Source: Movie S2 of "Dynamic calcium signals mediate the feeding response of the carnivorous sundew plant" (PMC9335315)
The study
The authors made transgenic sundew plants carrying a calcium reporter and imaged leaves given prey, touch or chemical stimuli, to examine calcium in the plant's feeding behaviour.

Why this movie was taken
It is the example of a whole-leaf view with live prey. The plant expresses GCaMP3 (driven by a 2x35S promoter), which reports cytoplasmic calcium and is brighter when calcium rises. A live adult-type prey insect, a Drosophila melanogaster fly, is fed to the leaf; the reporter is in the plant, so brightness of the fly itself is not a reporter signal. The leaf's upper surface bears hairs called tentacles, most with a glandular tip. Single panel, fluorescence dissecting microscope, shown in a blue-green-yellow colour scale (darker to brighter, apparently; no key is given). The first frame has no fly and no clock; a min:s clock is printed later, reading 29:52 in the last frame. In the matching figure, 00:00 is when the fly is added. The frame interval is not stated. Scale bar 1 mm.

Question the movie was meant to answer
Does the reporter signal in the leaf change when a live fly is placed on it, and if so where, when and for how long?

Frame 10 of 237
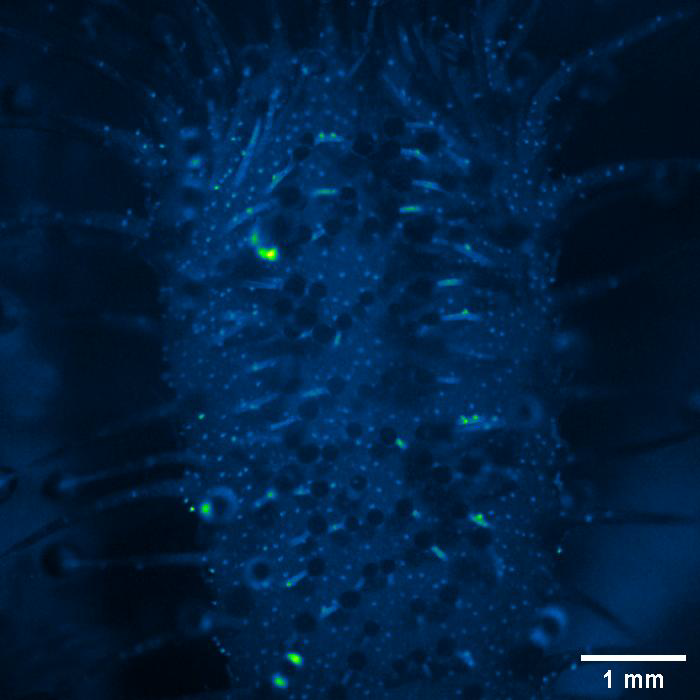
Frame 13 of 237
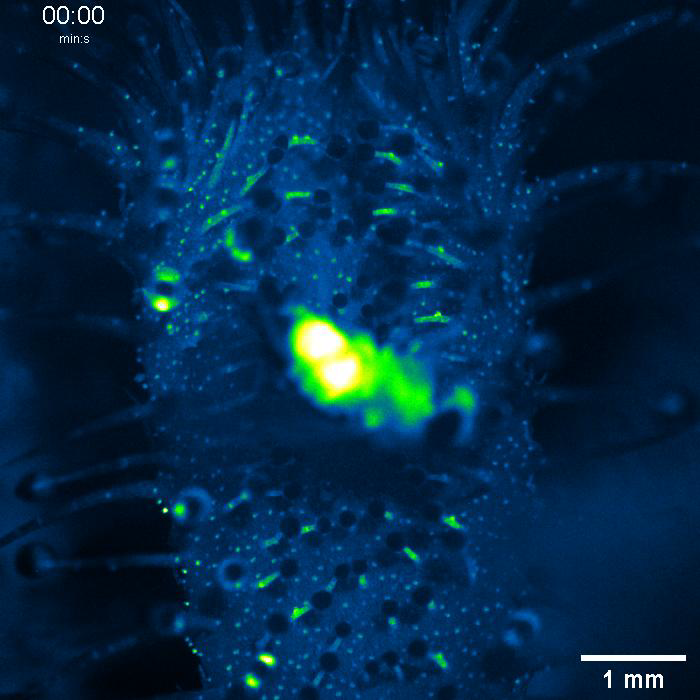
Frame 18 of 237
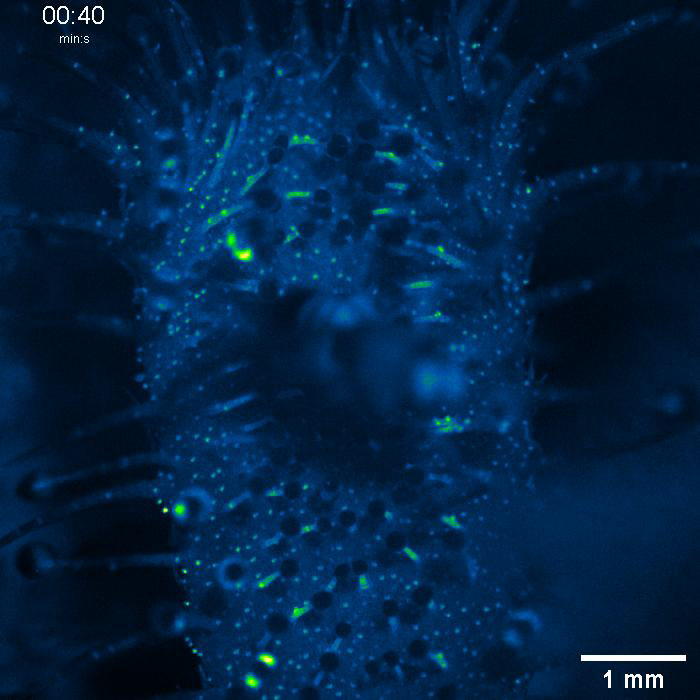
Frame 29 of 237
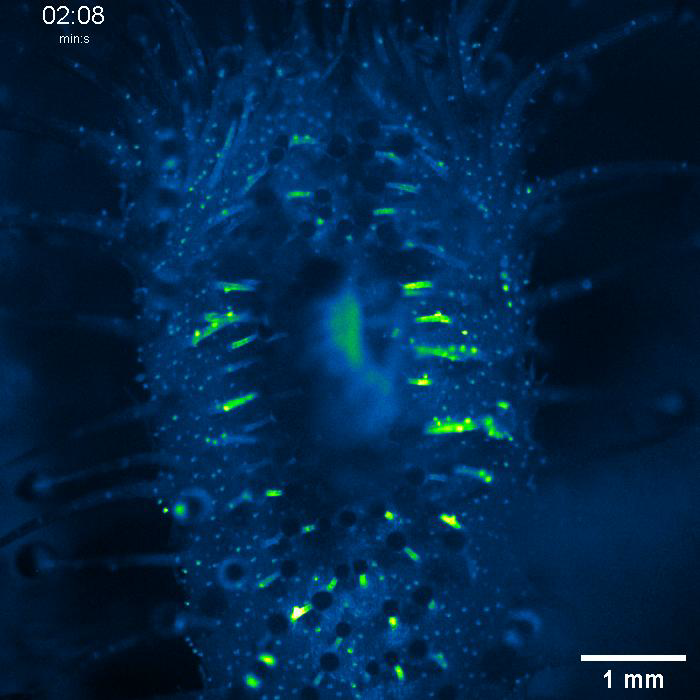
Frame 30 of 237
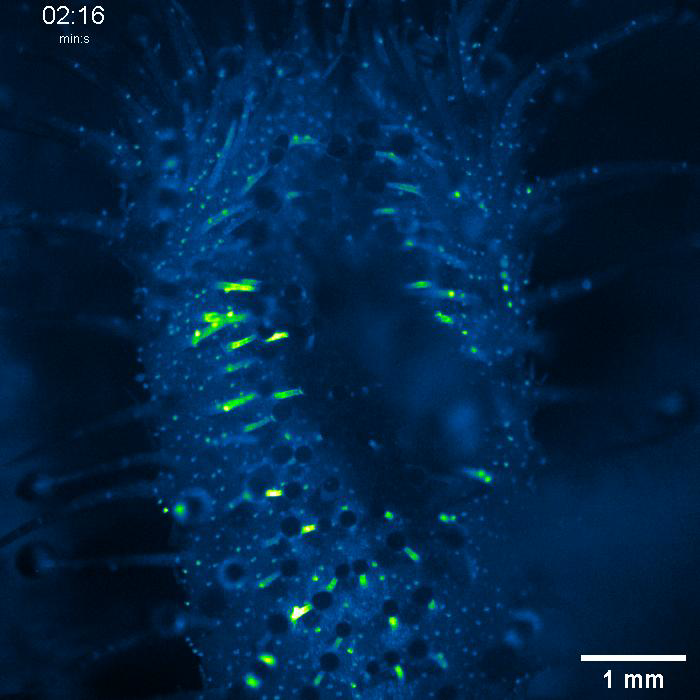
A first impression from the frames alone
Slow calcium rings leave individual stalk bases, widen and merge in the blade. From about 1:12 a faint ring of GCaMP3 signal widens around stalks that lit first, at roughly 2-3 µm/s by the earlier measurement. The rings merge by about 2:30-3:00. Electrical signals in sundew are reported to stop at the tentacle base, and action potentials travel far faster. The rings therefore suggest a separate, slower route by which a tentacle informs the blade. A cell-to-cell relay or a diffusing activator, such as an amino acid spreading in the cell wall space, would both fit. The mechanism is inference.

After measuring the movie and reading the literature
Slow calcium rings spread from sundew tentacle bases
When a fly lands on a sundew leaf, a calcium signal spreads slowly, about two thousandths of a millimetre per second, from the bases of single tentacles into the leaf; this is real, and the paper already reports it and plots its speed.

A sundew leaf catches prey with stalked tentacles. The question is whether a stimulated tentacle passes a calcium signal into the blade below it. Tests that would settle the mechanism (raw data, prey-free deflection, blockers, cuts, a dead or non-reporter leaf) could not be run here, and the radius-time test split evenly, three fits for slowing and three for constant speed.

What is seen is clear. With frames aligned and baseline removed, signal appears at stalk bases at 0:40-0:56, earlier than the stated 1:12, opens into rings or arcs, and merges by about 2:24-2:56. All 8 early foci, on 7 distinct stalks, show outward timing in at least two sectors, against 11 of 200 random centres in the same active area. Not every direction does so: 25 of 39 sectors are strictly outward and 19 of 39 also fall behind the front, so "ring" is often a partial arc. Speeds cluster around 2 um/s: 1.63-2.16 in six fits on three rings, 1.97 on the arrival map, 2.37 by sector. In the clearest ring the peak moves from 77 um at 72 s to 230 um at 152 s while the stalk fades, and a steadily bright stalk has no ring. Scattered light or drift would not give this.

It repeats in the two other close-up fly movies, S3 and S4. S3 is mixed: one of four sectors is confounded by a neighbouring wave. S4 gives 1.87-4.33 um/s in five of five chosen sectors. S5, S6 and S8 cannot test it, and S7 was not opened.

The reading as a slow tentacle-to-blade route is partly supported: spread is seen, but cause, mechanism and use by the blade are untested. The premise that electrical activity stops at the tentacle base conflicts with the source, which cites blade membrane-potential oscillations.

The finding is not new. The paper reports slow, low-intensity waves outward from tentacle bases in 14 of 20 experiments, marks them in Fig. 1A-B and plots a median near 2 um/s in Fig. 1C; Fig. 2 does not show them. Arabidopsis trichomes send concentric waves at 1.0 um/s, and radial local waves there are attributed to amino acid diffusion.

A possible residue, blade spots lighting 15-20 s after the front, did not survive matched thresholds and a random-position comparison, and I withdraw it. The lead is a correct rediscovery of a published result, so it scores low.

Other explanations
Scattered light or defocus: under 3%. Against: the peak moves outward and the outer ring rises while the stalk fades; one constantly bright stalk shows no ring (n=1 control).
Drift: under 2%; <=0.5 px against about 20 px of ring travel.
Fly shadow or fluorescence: under 3% for the rings, which lie away from the fly, though the fly dims part of the upper region around frames 28-31.
General brightening of the blade rather than waves: under 5%; 64% v 10% outward sectors against random centres in the same area.
Passive diffusion from one burst: about 20%. For: 3 of 6 fits, effective D 132-143 um2/s in two of the ring-A fits (245 in B left), near 116 um2/s for glutamate in Arabidopsis. Against: the other 3 fits.
Pure regenerative relay: about 20%. For: 3 of 6 fits. Against: ring height about halves with distance.
Prey fluid on the surface: about 5%; the rings centre on tentacles away from the fly, and non-contacting tentacles also start them.

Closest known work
PMC9335315 (source; opened): the same movie, waves and speed. Left as new: only the per-sector counts and radius-time fits, which are measurements of the reported event.
PMC8904797 (opened at passages): flicking one Arabidopsis trichome sends a concentric GCaMP3 wave at 1.0 um/s. Same geometry and scale; differs in species, single-cell hair, stimulus and immune context.
PMC9586480 (opened at passages): radial touch and wound waves in Arabidopsis cotyledons, initially 11.8 and 7.5 um/s, slowing, attributed to amino acid diffusion and GLR3.3. Same radial form and the lead's proposed mechanism; differs in speed and species.
PMC10511701 (abstract only): touch-induced calcium in leaf-tip trichomes spreads to the petiole.
PMC10181276 (abstract only): electrical responses in Drosera capensis; no calcium imaging in the abstract.

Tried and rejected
Delayed spot recruitment: my first analyses gave median lags of 15, 16 and 21 s, but used a stricter threshold for spots than for the front, and S3 drift correction failed in at least one frame. The matched-threshold rerun does not support it; withdrawn.
Diffusion v relay from radius-time curves: 3 fits each way, undecidable.
Whole-circle ring score: passed 1 of 4, replaced by the sector count.
S3 fourth sector (0.03 leading edge, 0.41 peak um/s): neighbouring wave enters; kept in the count as against.
Touch movies as a prey-free test: uninformative.

